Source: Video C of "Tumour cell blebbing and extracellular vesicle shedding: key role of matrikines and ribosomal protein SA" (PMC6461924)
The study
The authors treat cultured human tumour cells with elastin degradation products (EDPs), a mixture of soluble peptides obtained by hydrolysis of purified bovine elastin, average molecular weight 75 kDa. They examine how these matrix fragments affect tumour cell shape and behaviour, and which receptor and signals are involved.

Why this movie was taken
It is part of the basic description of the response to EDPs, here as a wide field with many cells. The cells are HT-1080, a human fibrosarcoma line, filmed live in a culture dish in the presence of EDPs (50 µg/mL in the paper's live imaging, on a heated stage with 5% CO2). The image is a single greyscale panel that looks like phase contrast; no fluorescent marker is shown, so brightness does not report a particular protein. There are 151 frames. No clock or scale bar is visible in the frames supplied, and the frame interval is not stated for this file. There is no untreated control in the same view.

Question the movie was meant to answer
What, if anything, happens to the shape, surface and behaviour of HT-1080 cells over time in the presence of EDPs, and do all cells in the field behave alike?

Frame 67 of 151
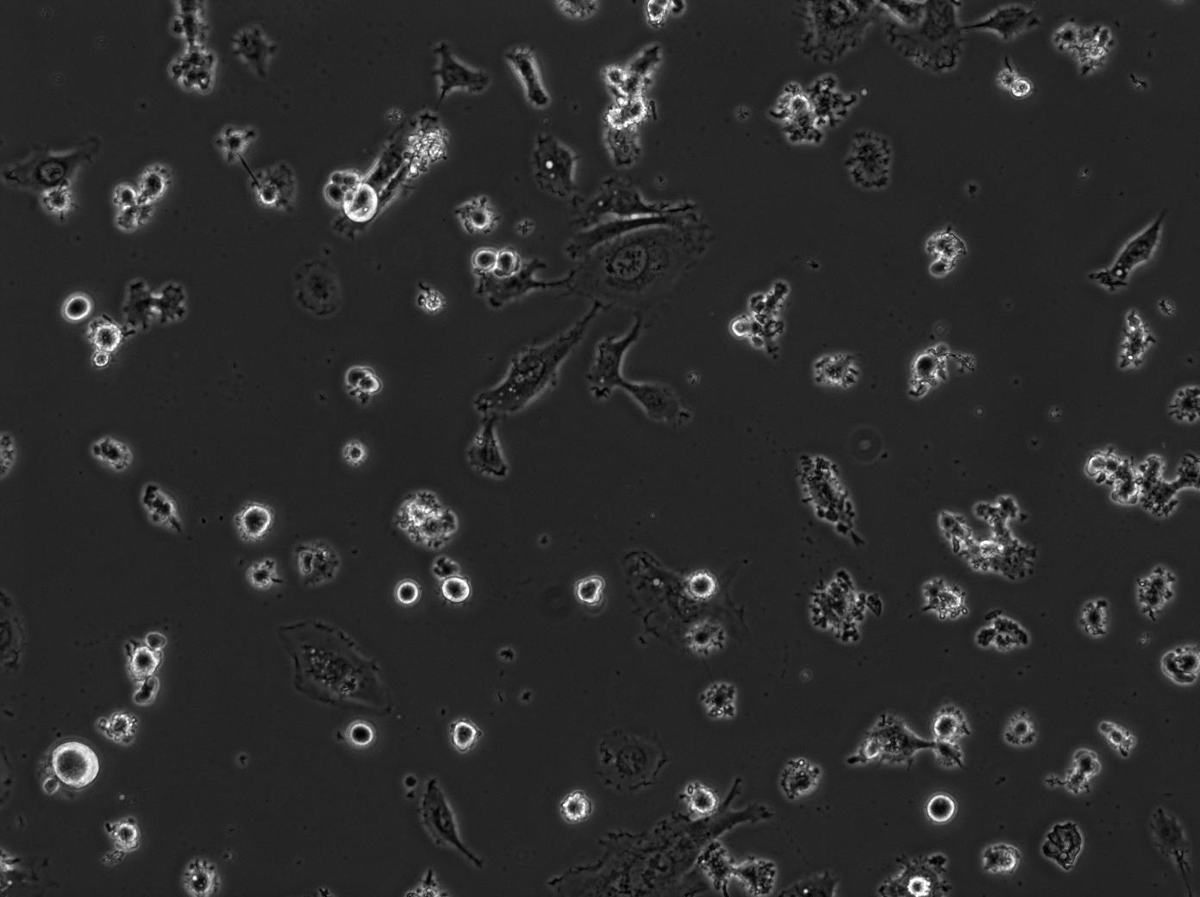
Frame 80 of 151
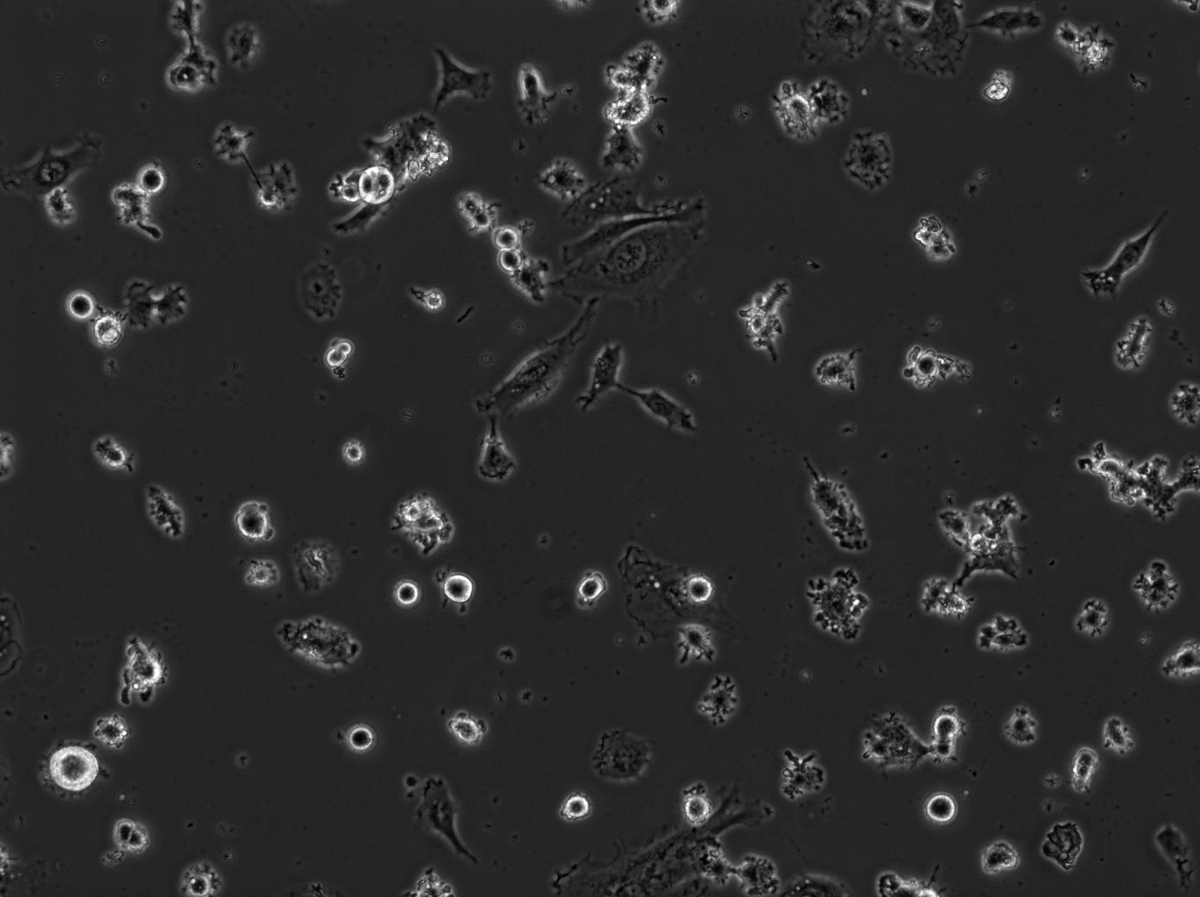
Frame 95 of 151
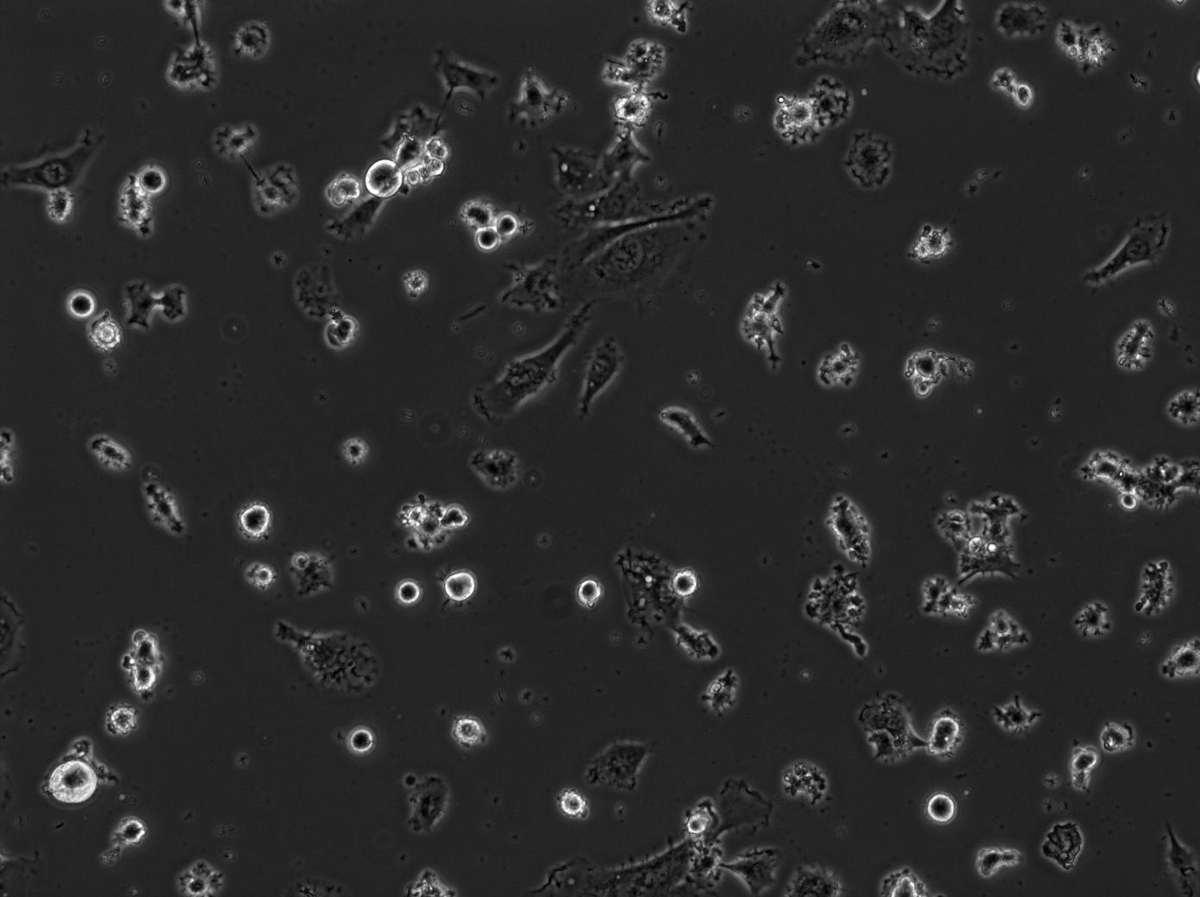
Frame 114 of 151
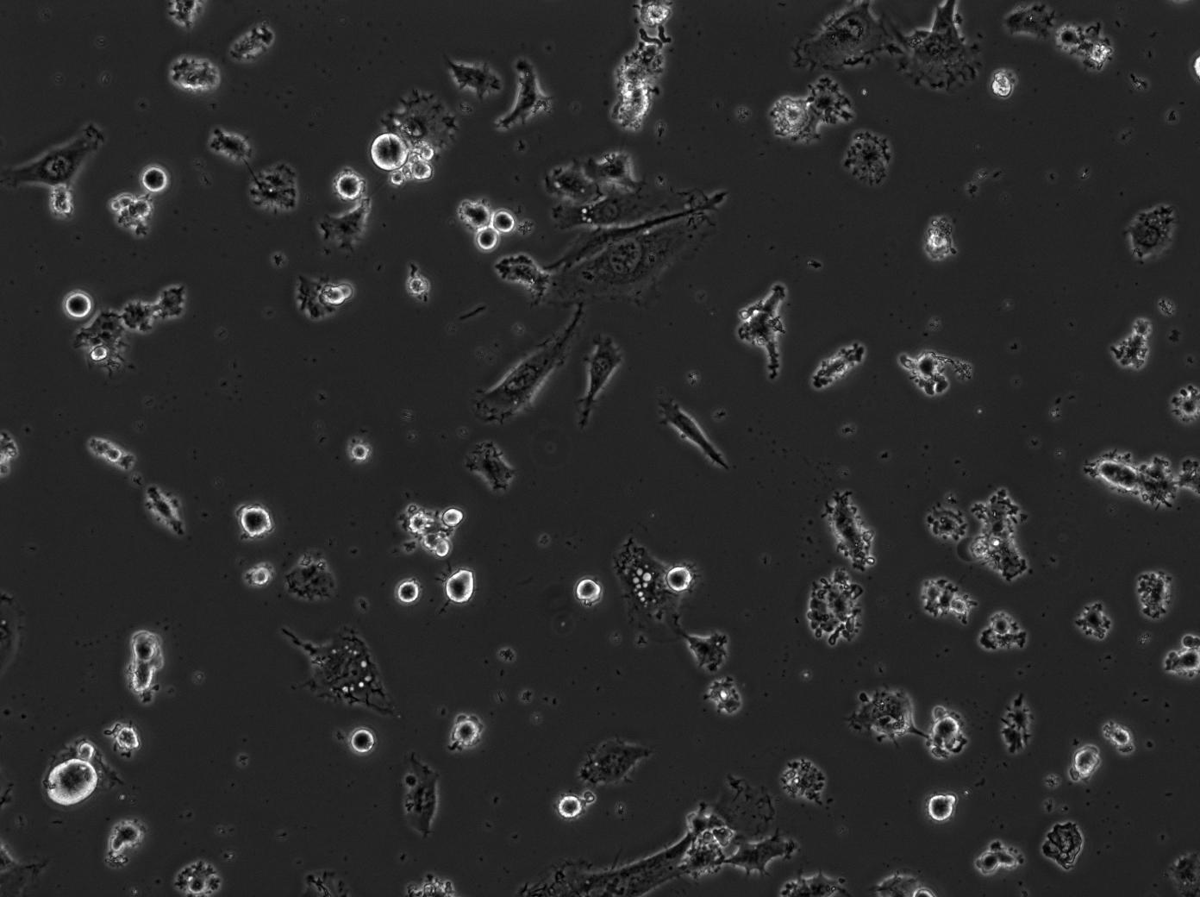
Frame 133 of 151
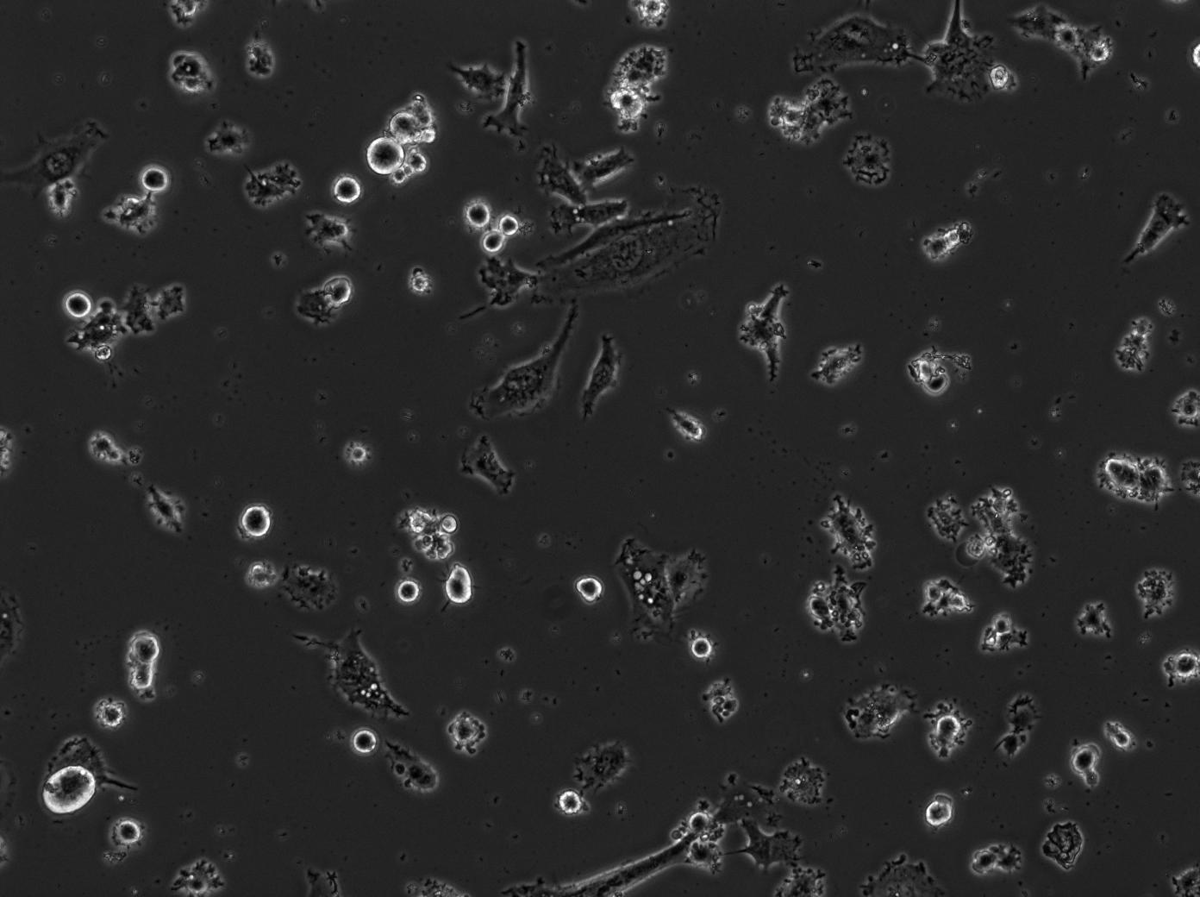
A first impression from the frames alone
A lobed, blebbing cell travels about one to two body lengths and docks on the edge of a spread cell. Seen: between about frames 67 and 103 this cell keeps throwing lobes to alternate sides while its body shifts steadily toward the flattened cell. It reaches that cell around 91-95 and stays on its margin to the end. A small round cell close by does not move, so the stage did not drift. The notes call net travel small, and this cell is an exception. Known from other work: blebs can drive locomotion when a cell has enough friction or a polarised cortex. Inference: circus blebbing may become productive here, or a barely attached cell may be drawn in by an invisible tether or pushed by fluid. The giant sphere nearby also moves in a similar direction, so passive drift is a serious alternative.

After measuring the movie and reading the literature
Blebbing cell wanders and sticks to a neighbour
One rounded, bubbling tumour cell in the field shifted about one body width in roughly 45 minutes, touched a thin flat neighbour with a granular patch on its surface, and stayed in contact with it for the rest of the film; why it moved and what holds it there are untested.

The event is real but single: one cell, one docking. Two needed tests fail or are missing. Directed travel is not significant once the choice of window is allowed for (p=0.18), and nothing in the movie tests adhesion.

A small lobed cell left of the central spread group approaches a very thin flat cell and stays on it. Fixed specks hold still to about a pixel. Between about frames 67 and 92 the cell moves 44 px, 1.1 diameters; the field's mean shift is near zero. It is the only one of 39 tracked objects to exceed its own diameter over frames 64-94. Another track with a similar shift proved to be a spindle cell retracting from its neighbour. The gap closes from 53 px at frame 68 to the segmentation limit at 85, with firm contact visible at 95 and kept to 151; wandering then shrinks several-fold.

Measurements against a purposeful approach: the cell first moved away (9.5 px, frames 60-68), and of 34 steps 19 were toward and 15 away. It had blebbed for over 45 frames with 5 px net shift, its lobes are nearly balanced, and motion after a lobe is backward on average. Measurements against pure jostling: the travelling blocks look straight before correction (p=0.034), and 19 of 20 other or similar shape-changing objects counted did not travel a diameter. The small spiky cell nearby shifted in a similar direction, leaving a little room for local flow; the giant sphere moved perpendicular and the round cell below stayed fixed.

Frames are about 100 s apart, by matching the paper's 75 min panel to frame 46, while a bleb cycle takes about 48 s. Lobes therefore cannot be linked to steps.

What is seen is a dark granular clump that swings around the body and is first to meet the flat cell at frame 95. It also came close at frame 83 without holding. My reading is a loosely attached cell that wandered until this clump was caught. Its cause and the clump's stickiness are inferred. No tether was seen, but a thin one is not excluded.

The paper's text and Figs 1, 2 and S Figs 1, 2, 4, 7, 9 show no cell travel or docking. Other phase movies are close crops. The dependence of bleb migration on force transmission and adhesion is reviewed in PMC9337749; only this example is added.

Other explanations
1. Productive bleb-driven locomotion with real polarity (about 18%). For: only object in 39 to exceed its diameter; clump mostly at the rear and a large lobe toward the flat cell at f69-73; travelling blocks straight at p=0.034; net gain from the pre-lobe position 5-6.6 px, above the shuffled null. Against: that window was picked after seeing it (scan-corrected p=0.18) and the gain is partly circular, because any jump creates new area on that side; raw-step net travel equals random directions (p=0.57), lobes nearly balanced (mean unit vector -0.16,0.06), motion after a lobe backward on average (cosine -0.2 to -0.4).
2. Drawn in by a retraction fibre or hidden tether (about 15%). For: fibres are visible between other cells; a 22 px step at f94-95 coincides with clump contact. Against: none seen at high contrast in 8 frames of f70-94; this check was not calibrated on the fibres visible elsewhere, so a thin tether is not excluded.
3. Local fluid push (about 8%). For: the spiky cell to the right shifted in a similar direction. Against: it did so in a hop around f90-92, after most of the travel; field mean near zero, cell 75 px below immobile, sphere perpendicular.
4. The flat cell migrated to the blebbing cell (about 4%). Its centroid is almost still in f60-90.
5. Stage drift or splice artefact: excluded.

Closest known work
Nearest opened: PMC9337749 (passages; review): migrating cells must transmit force to their surroundings, low adhesion and high contractility favour blebs, and E-cadherin contact with neighbours can polarise blebs. Same: general principle. Differs: no docking of a circus-like blebbing cell under EDPs in the passages read.
PMC10778383 (opened, passages): some HT1080 cells bleb under Arp2/3 inhibition while others do not. Same: line and mixed response. Differs: inducer; no docking in the passages read.
PMC6461924 (source, opened): same cells and treatment; no travel or docking found.
PMC12994749 (abstract only): model in which adhesion-free bleb migration is very inefficient; consistent with slow travel.
PMC4522647, PMC4328143 (abstracts only): persistent leader-bleb or stable-bleb migration, unlike the alternating lobes here.
Left as new: one worked example of slow displacement and docking in EDP-treated HT-1080 on an open dish; no new mechanism.

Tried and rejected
Global phase correlation for drift: biased by early mass rounding; replaced by fixed specks. Lobe-versus-step test: inconclusive, partly circular, and the frame interval exceeds the bleb cycle. Random-walk test on raw centroids: dominated by lobe jitter; repeated on 5-frame blocks, not significant after scan correction. Track 47 as a second traveller: inspected and rejected. Flat-cell segmentation after f94 merges or splits the two cells, so its centroids are not used. Tether search: negative but uncalibrated. Automatic tracks can merge or lose touching cells, so the 39 objects are a sample, mostly but not all blebbing cells. A check named an unknown movie. Could not be run: faster sampling, adhesion or actin labels, blebbistatin, an untreated wide field.

